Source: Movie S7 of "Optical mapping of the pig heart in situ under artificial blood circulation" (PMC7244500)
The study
The authors image electrical activity on the surface of the heart in anaesthetised, open-chest pigs, using fluorescent voltage-sensitive dyes and a fast camera. Here a bypass circuit maintains the circulation, and the dye was given together with blebbistatin, a drug used to stop contraction.

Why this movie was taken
It belongs to the tests of Cardiogreen (indocyanine green), a clinical vessel dye that also responds to voltage. The heart is paced every 500 ms (the legend does not say where; the related figure used apex pacing). Each image is a ratio of two signals, 660 nm excitation/720 nm emission and 780 nm excitation/808 nm emission, meant to approximate the action potential. It is a single panel in a red scale; the legend does not explain the scale. The mapped area, about 55 × 55 mm, is the anterior surface: right ventricle, anterior interventricular sulcus and left ventricle, not labelled in the frames. Frames are 2 ms apart, printed clock 2 to 1000 ms. Scale bar 10 mm.

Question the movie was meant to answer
What does the Cardiogreen ratio signal show over space and time across the paced heart surface?

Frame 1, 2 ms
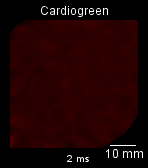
The ventricular muscle appears to be electrically at rest, between paced beats: the Cardiogreen ratio is low and nearly even across the whole mapped anterior surface, with no front separating excited from unexcited muscle. The faint millimetre-scale mottling, including slightly higher patches along one margin, is probably noise or uneven dye, and a single frame cannot show whether any patch is an early activation site. Because the scale is unexplained, reading low as resting is provisional until a beat arrives.

This surface spans right and left ventricle and the sulcus between them, where the anterior interventricular artery runs. In ventricular muscle generally, myocytes rest near −85 mV; sodium current depolarises each cell within milliseconds, gap junctions pass the excitation on, calcium current sustains a plateau, and potassium currents repolarise the cell. Blebbistatin blocks myosin, uncoupling contraction from this electrical cycle, so motion should contribute less to the signal; the bypass circuit keeps the muscle perfused.

Cardiogreen that has reached myocyte membranes should report voltage, whereas dye in blood would add mostly background. Pacing every 500 ms should give about two beats in this second. The test is whether the ratio rises as a travelling wave, holds a plateau and recovers, as action potentials would.

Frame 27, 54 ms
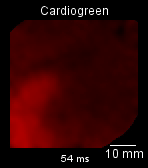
The first paced beat is now exciting the ventricle: myocytes along one margin of the mapped area are depolarising while most of the surface stays at rest. The ratio stays low until about 36 ms, rises weakly by 46 ms and strongly by 54 ms, over a patch reaching nearly 20 mm inward. This supports reading low as resting. The starting mottling had faded by 10 ms, so it was noise or a processing effect rather than fixed uneven dye, and not early activation.

Between 46 and 54 ms the patch brightens more than its border advances. Its cells were therefore probably excited close together, perhaps by a wave surfacing from deeper muscle or through Purkinje fibres. A sodium-driven upstroke takes only milliseconds in one cell, but each pixel pools many cells at different depths, slowing the rise. Apex pacing is plausible, though the site lies unseen.

A small dip near the opposite corner remains unexplained, possibly residual motion or a vessel.

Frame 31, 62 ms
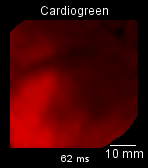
Excitation is recruiting more of the ventricle along the margin where it began and along the adjoining one, while the far side stays near rest. The first patch keeps depolarising from 54 to 62 ms. Its half-risen zone widens inward by roughly 8 to 10 mm, near 1 m/s, although the steepest step along most of its inner edge stays in place, so a vessel or a change in fibre layers may separate it from the muscle beyond. Along the adjoining margin, cells rise in order away from the patch: the half-risen point travels about 14 mm in these 8 ms, an apparent 1.8 m/s, with a weaker rise further ahead. Ventricular muscle generally conducts at under 1 m/s, so the wave probably meets this margin at an angle, arriving from outside the view, from deeper layers or through Purkinje fibres.

Muscle beyond a narrow oblique band also starts to depolarise, while the band stays low. A vessel or fat in the interventricular sulcus could weaken the voltage signal there; late activation is the alternative, and later frames should distinguish them. The dip near the opposite corner persists in place, which favours a fixed structure over flicker.

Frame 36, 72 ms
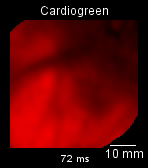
The excitation now spreads inward as a front, adding muscle beside the first patch and along the adjoining margin, while tissue toward the far corner stays near rest. The inner border of strong signal advances by roughly 7 mm in 10 ms, an apparent 0.7 m/s. That fits cell-to-cell conduction through gap junctions, and is slower than the apparent spread along the margin. The front closes around a low pocket from both sides, probably muscle reached later, though weaker signal there is possible. The first patch climbs more slowly than its neighbours, suggesting that most of its cells have finished their upstroke and are nearing plateau, although the top of the display scale could flatten the rise.

Muscle beyond the oblique band keeps depolarising while the band rises much less, which favours vessel or fat over late activation, but does not settle it. The far-corner dip is less fixed than I suggested: a small rise now appears beside it, a pairing more typical of residual motion at a vessel edge than of local excitation.

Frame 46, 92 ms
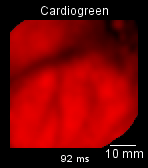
The excitation has now taken in most of the muscle on the near side of the oblique band, while the first-excited patch has stopped rising and even dims slightly. Those first cells have probably passed into early plateau, held by calcium current. Because the ratio falls rather than staying pinned, display saturation alone cannot explain their levelling off.

The low pocket fills mainly between 76 and 88 ms, so most of it was late-activated muscle. It brightens over much of its width at once, including a local island, rather than only from its edges; fronts converging at an angle or excitation surfacing from below could do this. A thin low stripe remains there, as in the first patch, perhaps where smaller vessels weaken the signal.

The oblique band stays low with excited muscle along much of both sides, strengthening the case for vessel or fat in the sulcus. Toward the far corner the ratio remains low, so that tissue is either late or poorly reporting. The paired rise and dip there intensify with no front arriving, still favouring motion.

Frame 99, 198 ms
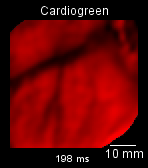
The ventricle has completed its depolarisation and is mostly in the action potential plateau, with recovery already advancing where excitation entered. Muscle toward the far corner, still low at 92 ms, fills in by about 128 ms, so much of it was activated late rather than reporting poorly. Most muscle then loses ratio gradually with no clear recovery front, but unevenly: at 198 ms the first-excited patch keeps about 60% of its rise, and muscle further inward or beyond the sulcus about 75 to 85%. In ventricular myocytes generally, waning calcium current and growing potassium current produce such a sagging plateau, although Cardiogreen also has a slow voltage response (PMC5554165) that could alter the slope.

The low oblique band sharpens and gains a forked side branch. In the study's Cardiogreen loading recording, an artery of matching course and fork fills from the far-corner end. The band is therefore probably the anterior interventricular artery, perhaps with its vein, so the far corner lies toward the base and the entry margin toward the apex. Masking alone should leave its ratio nearly flat, yet it falls below its resting level, so dye-filled blood, changing vessel volume or slight motion probably adds a non-voltage signal. The curved margin brightens until about 160 ms before easing, and the far-corner rise and dip extend in a jagged line; residual motion could explain both.

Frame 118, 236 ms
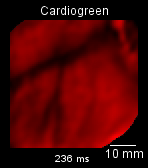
The ventricle is moving from plateau into repolarisation. Muscle on both sides of the sulcus loses ratio steadily between 198 and 236 ms, far more slowly than it gained it. In ventricular myocytes generally, calcium channels inactivate while delayed-rectifier potassium currents grow, so the voltage falls over tens of milliseconds.

The decline is uneven. Muscle around and beside the forked side branch, on the side diagonally opposite the far corner, fades most, whereas muscle toward the curved margin keeps more of its signal. The faster-fading cells lie toward where excitation entered, so earlier activation probably gives them a head start, although regionally shorter action potentials are possible. The vessel's non-voltage signal may also exaggerate the fall near the fork. No sharp recovery front appears, as expected when each cell repolarises slowly and its neighbours overlap with it.

The jagged far-corner rise brightens locally while the muscle recovers, further evidence that it is not following voltage. The curved margin also stays high, so its recovery time remains unreliable.

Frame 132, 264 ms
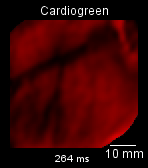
Repolarisation is now well under way across the ventricle. Muscle on the near side of the sulcus loses ratio faster than at any time so far, smoothly and with no travelling edge. Muscle around the fork has gone furthest and is nearly as low as the vessel beside it, while muscle toward the curved margin, strong at 236 ms, also loses much of its signal. This is the phase when, in ventricular myocytes generally, potassium efflux outweighs the waning calcium current and inward-rectifier current begins to speed the return to rest.

Muscle beyond the sulcus fades at only about half the near-side rate, although it began depolarising by 62 ms. It still keeps roughly 45% of its own rise, against almost none in the first-excited patch, while a strip of late-activated muscle near the far corner is already dim. Activation order alone therefore explains recovery less well than I suggested. Regional action potential duration probably contributes, but drift or Cardiogreen's slow voltage response could mimic it. The jagged far-corner rise and the curved margin stay high, out of step with the recovering muscle, so they remain poor voltage readings.

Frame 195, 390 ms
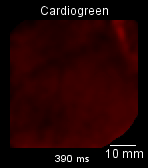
The ventricle has finished repolarising and is back near rest. Near-side muscle falls fastest until about 286 to 306 ms and muscle beyond the sulcus until about 326 ms; little changes after about 348 ms, leaving a low, fairly even ratio close to that before the beat. In ventricular myocytes generally, inward-rectifier potassium current completes this return while sodium channels recover, restoring excitability. Locally, most muscle takes about 200 to 260 ms from half upstroke to 85% recovery, a plausible action potential at 500 ms pacing; the whole surface needs roughly 300 ms because activation and recovery are staggered.

Muscle beyond the sulcus, still strong at 264 ms, catches up by about 348 ms. Larger signal cannot explain its lag, because its rise is no bigger than on the near side. Scaled to its own rise, it lasts about as long as muscle toward the curved margin and longer than the first-excited patch, so regional action potential duration remains plausible.

The vessel and its side branch are darkest around 286 to 306 ms, well below their resting level, then recover until they almost merge with the muscle. Muscle around the fork and a strip near the far corner also dip below rest, so their early fading was partly non-voltage. Beat-linked motion or vessel volume probably contributes. The curved margin also subsides, whereas the far-corner rise dims but outlasts muscle recovery, still suggesting residual motion.

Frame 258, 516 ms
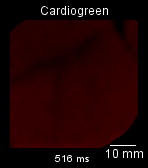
The ventricle is in its electrical rest interval, with sodium channels probably available again. Muscle on both sides of the sulcus stays low and nearly even, drifting down only slightly from 390 to 516 ms, with no new front. In ventricular myocytes generally, inward-rectifier potassium current holds this stable resting potential, while pumps and exchangers restore ion gradients. Upstrokes first appeared between about 36 and 46 ms, so 500 ms pacing predicts the next around 536 to 546 ms; quiet muscle at 516 ms is consistent with that.

The far-corner rise fades through 454 ms, then gives way to a dip that appears by 474 ms and lengthens along nearly the same line. Such a reversal beside resting muscle cannot be an action potential, and strengthens the case for residual motion or vessel volume change.

The sulcus vessel and its side branch darken, nearly vanish by 494 ms, then darken again. My earlier single beat-linked dip was too simple: their signal also fluctuates at rest, perhaps with flow or slight movement.

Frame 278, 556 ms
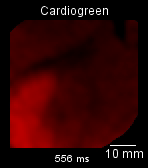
The second paced beat is now exciting the ventricle, and it enters by the same route as the first. Myocytes along the entry margin stay at rest through about 536 ms, begin depolarising weakly by 542 ms and rise steeply through 550 to 556 ms, close to 500 ms after the first beat's sequence. The repeat shows that these cells have recovered excitability and that their ratio upstroke follows pacing rather than chance noise.

The patch again reaches about 17 mm inward and brightens more than its border moves between 550 and 556 ms, as if one broad wave reached its cells almost together. The pocket ahead of it is low again, as expected if it is activated late on each beat. Muscle beyond the sulcus and along the adjoining margin has begun a weaker rise.

The sulcus vessel and its side branch darken by 536 to 542 ms, before the clear upstroke, and the far-corner dip was already present at rest. This beat's excitation therefore did not start either signal; flow or residual motion remains likelier.

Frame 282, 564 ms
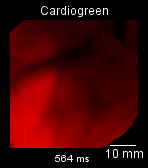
The second beat is repeating the first beat's recruitment about 500 ms later: the first-excited muscle continues its upstroke, while cells along the adjoining margin and beyond the sulcus depolarise more weakly. Along the adjoining margin the rise again runs in order away from the entry patch. Its half-risen point advances about 11 mm between 556 and 564 ms, an apparent 1.4 m/s, still faster than typical surface conduction, so arrival at an angle from outside the view, from deeper layers or through Purkinje fibres remains likely. Its curved end is still open to motion.

Within and beyond the patch the half-risen zone widens inward by about 7 to 9 mm in these 8 ms, near 1 m/s, so excitation is travelling on into the muscle ahead, including a small island. The steepest step at the patch's edge nevertheless stays where it was on the first beat. That suggests fixed anatomy, perhaps a small vessel weakening the signal or fibre layers that delay activation locally.

The sulcus vessel stays low as muscle on both sides rises, and the far-corner dip persists beside muscle still near rest, so neither follows this upstroke.

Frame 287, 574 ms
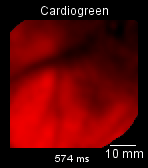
Excitation now takes in the muscle beyond the first patch, as it did at the same phase of the first beat. Between 564 and 574 ms, myocytes inward of the patch depolarise along nearly its whole inner border, while the patch itself climbs only a little and is probably nearing plateau. Between them a narrow stripe stays lower, with excited muscle now on both sides. This favours a small vessel or other fixed structure weakening the signal there, though the muscle beyond still rises later than the patch, so some real delay remains.

Along the adjoining margin, the rise includes a band lying inside the curved edge, so it is not solely an edge-motion effect. Excitation closes around the late pocket from both sides, and the pocket has begun only a weak rise.

Muscle beyond the sulcus also depolarises more strongly nearest the entry side. The far-corner dip breaks up around a small new rise while its surroundings stay near rest, repeating a beat-linked pattern, probably motion.

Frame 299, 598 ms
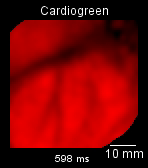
The second beat has now excited most of the muscle on the near side of the sulcus, leaving tissue toward the far corner as the last to depolarise. The late pocket fills mainly between 578 and 590 ms, about 500 ms after it filled on the first beat. Its cells again rise over much of its width, including the same local island, so this late activation follows a reproducible route, perhaps set by fibre layers or by excitation surfacing from below. The first-excited patch meanwhile dims slightly, as expected if its cells are entering early plateau.

The narrow stripe beside that patch now shows a fork and joins the low sulcus band, so it is probably the side branch seen on the first beat. A fainter stripe stays low within the filled pocket, perhaps another small vessel.

Beyond the sulcus, muscle rises more modestly, and its excitation extends toward the far corner. There, the paired rise and dips strengthen ahead of clear local activation, still favouring motion.

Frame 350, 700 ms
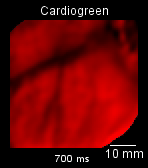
The ventricle has completed its second depolarisation and settled into a sagging plateau, matching the first beat's state about 500 ms earlier. The last muscle toward the far corner, on both sides of the sulcus, gains signal mainly by about 632 ms. Elsewhere the ratio falls slowly from roughly 632 to 700 ms without a recovery front, as expected when inward calcium current wanes against growing potassium current. Muscle around the fork, toward the entry side, again declines most. Its early activation probably contributes, although the vessel's non-voltage signal may exaggerate the loss.

The sulcus vessel and its forked side branch darken and sharpen while muscle is still depolarised, again too much for passive masking alone. The upper part of the fainter stripe in the late pocket largely fills, so I was too quick to suggest a vessel there; late activation explains at least part of it.

The curved margin brightens until about 660 ms and then changes little as neighbouring muscle fades, and the jagged far-corner rise grows late in this interval. Their recurrence at this phase suggests beat-linked residual motion, since a repeatable signal need not be voltage.

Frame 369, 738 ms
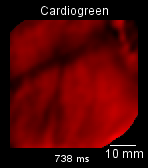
The ventricle is leaving plateau and beginning to repolarise on the second beat, as it did about 500 ms earlier. Muscle on both sides of the sulcus loses ratio steadily from 700 to 738 ms, with no sharp edge, consistent with potassium efflux gradually outweighing calcium entry in overlapping cells.

Muscle beside and around the fork again fades most, while muscle toward the curved margin and beyond the sulcus keeps more signal. The repeat makes chance drift an unlikely cause of this pattern, but does not separate early activation from regionally shorter action potentials. A narrow strip between the fork's branches stays higher than tissue millimetres away. Gap-junction coupling generally smooths such fine differences in recovery, so the vessel probably adds a local non-voltage signal, although the broader fading beside it is more likely muscle repolarising.

The jagged far-corner rise persists and brightens at its outer end as muscle recovers, again out of step with voltage.

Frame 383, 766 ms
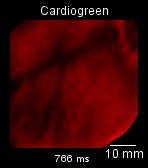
The ventricle is now repolarising in earnest on the second beat, reproducing the first beat's state about 500 ms earlier. Muscle ratio falls steadily from 738 to 766 ms with no travelling edge, consistent with cells across the surface repolarising in broadly overlapping time as potassium efflux outweighs the remaining calcium current.

Muscle between the entry margin and the fork has gone furthest and now nearly matches the darker vessel branch beside it. The strip between the branches also fades while staying higher than its flanks, so it probably carries a real voltage signal with a vessel-related offset, rather than non-voltage signal alone.

Muscle toward the curved margin loses much of its signal, whereas muscle beyond the sulcus again falls at about half that rate, and a strip of late-activated tissue near the far corner is already dim. This order recurs on both beats, so it is reproducible, but activation time alone does not explain it. Regional action potential duration could, although the far-corner strip also dipped below rest after the first beat, so part of its early loss is probably not voltage. The curved rim and jagged far-corner rise change only modestly and remain unreliable for recovery timing.

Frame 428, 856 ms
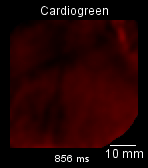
The ventricle has almost completed its second repolarisation and is nearing rest, about 300 ms after this beat's first upstroke, as on the first beat. Near-side muscle falls steeply from 766 ms and levels off by about 806 ms; muscle beyond the sulcus keeps falling until about 826 ms, then more gradually. In ventricular myocytes generally, inward-rectifier potassium current finishes this return, and sodium channels regain availability as the membrane repolarises.

Beyond the sulcus, muscle opposite the junction with the side branch dims early, while muscle nearer the entry side, which rose more strongly, holds signal longer. By 842 to 856 ms both are low, and slightly lower than near-side muscle toward the curved margin. As on the first beat, signal size does not explain the lag, since the rise beyond the sulcus is no larger than on the near side. Scaled to that rise, half recovery takes about 190 ms, like muscle toward the curved margin and longer than the roughly 160 ms of the first-excited patch.

The vessel and side branch are darkest around 796 to 826 ms, then blend toward muscle, repeating the first beat's late dip. The curved rim subsides, but the far-corner rise outlasts muscle recovery, still favouring motion.

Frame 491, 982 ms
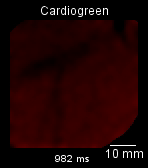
The ventricle is back in its electrical rest interval, with no new wave of excitation. Muscle toward the curved margin loses most of its excess signal while the tissue around the fork evens out with its neighbours, so by 982 ms both sides of the sulcus are low, the far side sitting slightly lower than the near side, probably from slow baseline drift. Inward-rectifier current generally holds myocytes here at rest. If pacing continues, the next upstroke is due around 1042 ms, after the movie ends, so quiet muscle is expected.

The sulcus vessel and its side branch darken again, most clearly around 918 to 962 ms, then ease by 982 ms with no excitation nearby. This again points to vessel volume, flow or slight movement.

The far-corner rise fades, and a dip seen by 918 ms grows inward through 982 ms. It appears earlier in the cycle than the first one noted, by 474 ms, so it recurs without strict beat timing; bypass flow or ventilation could contribute.

Across two beats, the muscle ratio behaves like an action potential; the vessel and far-corner signals do not.

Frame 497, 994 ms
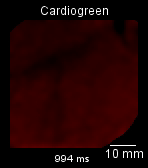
The ventricle stays in its electrical rest interval, and nothing visibly changes in the muscle from 982 to 994 ms. Both sides of the sulcus remain low apart from faint flicker, with no upstroke. That fits cells held near rest about 48 ms before the next expected one. The thin, slightly higher rim along the entry margin was already present at 982 ms and does not spread inward, so it is more likely an edge effect than early activation.

The sulcus vessel is still clearly low, and its forked side branch is faintly so, whereas both had nearly vanished at the same phase of the previous cycle, 494 ms. Their easing by 982 ms was therefore only partial. This mismatch between cycles weakens strict beat-locking and leaves flow, vessel volume or slight movement as likelier causes. The far-corner dip also holds its place beside resting muscle, so it still does not behave like voltage.

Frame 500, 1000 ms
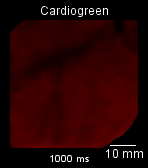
The ventricle is most likely still in its electrical rest interval when the recording ends. The muscle ratio does creep up from 994 to 1000 ms, but slightly and almost together on both sides of the sulcus, with no entry patch, front or late pocket. Both paced beats began at the entry margin and took tens of milliseconds to cross this surface, and the next is not due until about 1042 ms. A field-wide rise is therefore unlikely to be myocytes depolarising. Baseline drift or filtering at the end of the record is likelier, perhaps like the mottling that faded within 10 ms of the start.

The sulcus vessel and its side branch stay low, standing out a little more as muscle rises around them, while the far-corner dip shrinks without local excitation.

Overall, Cardiogreen follows two repeatable cycles of activation, plateau and recovery in muscle, but small baseline shifts and vessel or edge signals cannot be read as voltage.

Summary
Paced ventricular muscle passes excitation from myocyte to myocyte. Sodium current drives each upstroke, calcium current generally sustains the plateau and potassium currents restore rest, while blebbistatin limits contraction. The Cardiogreen ratio starts low and nearly even at 2 ms. The first beat enters at one margin between about 36 and 54 ms, fills a late pocket mainly by 88 ms and reaches the far corner by about 128 ms. Muscle then sags through 198 ms, most where excitation entered. It repolarises fastest between about 236 and 286 ms on the near side of the sulcus and about 264 and 326 ms beyond it, and is near rest after about 348 ms. The second beat repeats this about 500 ms later: upstroke from about 542 ms, late pocket filled by 590 ms, far corner by about 632 ms, sagging plateau to 700 ms, and recovery nearly complete by 856 ms. Muscle then rests to 1000 ms, apart from slight drift. In the study's Cardiogreen loading recording, an artery of matching course and fork fills from the far-corner end, so the low oblique band is probably the anterior interventricular artery with a forked side branch, and excitation travels roughly from apex toward base. The vessel, the curved rim and the far-corner signals follow other, probably mechanical or blood-related, influences.

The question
The movie answers partly, and most clearly for muscle. The ratio rises in an ordered sequence across the surface (46 to 128 ms), sags through a plateau, recovers and repeats at the pacing interval with the same entry patch and late pocket (compare 54 with 556 ms, and 236 with 738 ms). Locally, most muscle takes about 200 to 260 ms from half upstroke to 85% recovery. That is what action potentials should produce. It is not voltage everywhere: the sulcus vessel falls below its resting level during plateau and fluctuates at rest, and the far-corner signal outlasts muscle recovery and then reverses (198, 390, 516, 1000 ms). Cardiogreen also has fast and slow voltage responses (PMC5554165), which make its ratio signals difficult to obtain cleanly (PMC7698624), so activation order is safer to read than plateau shape. Without an electrode recording, a calibrated scale or a marked pacing site, absolute voltage, exact action potential duration and the origin of excitation remain unknown.

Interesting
First, excitation runs along one margin in order over roughly 30 mm at an apparent 2 m/s, faster than ventricular muscle usually conducts, and a pocket inward fills late, including through a local island, on both beats. This could mean a wave meeting the surface at an angle from deeper layers or Purkinje fibres. I am confident of the pattern, much less of the cause. Needle electrodes through the wall, or moving the pacing site, would test it.

Second, recovery order does not simply follow activation. Half recovery takes about 160 ms in the first-excited patch but about 185 to 190 ms beyond the sulcus and toward the curved margin, on both beats, and signal size does not explain it. In pig left ventricular wedges, action potential duration also depended only weakly on activation order (PMC3792354). Regional action potential duration is plausible, but the dye's slow response could contribute, and muscle by the fork and a strip near the far corner dip below rest, so their early loss is partly non-voltage. My confidence is moderate in the pattern, low in the cause. Monophasic action potential recordings on both sides would decide.

Third, the probable artery and its side branch darken during plateau and late repolarisation, and again at rest. Blood volume, flow or slight motion could cause this; a non-voltage origin is likely, the mechanism uncertain. Changing pump flow, pausing ventilation and tracking surface markers would separate them.

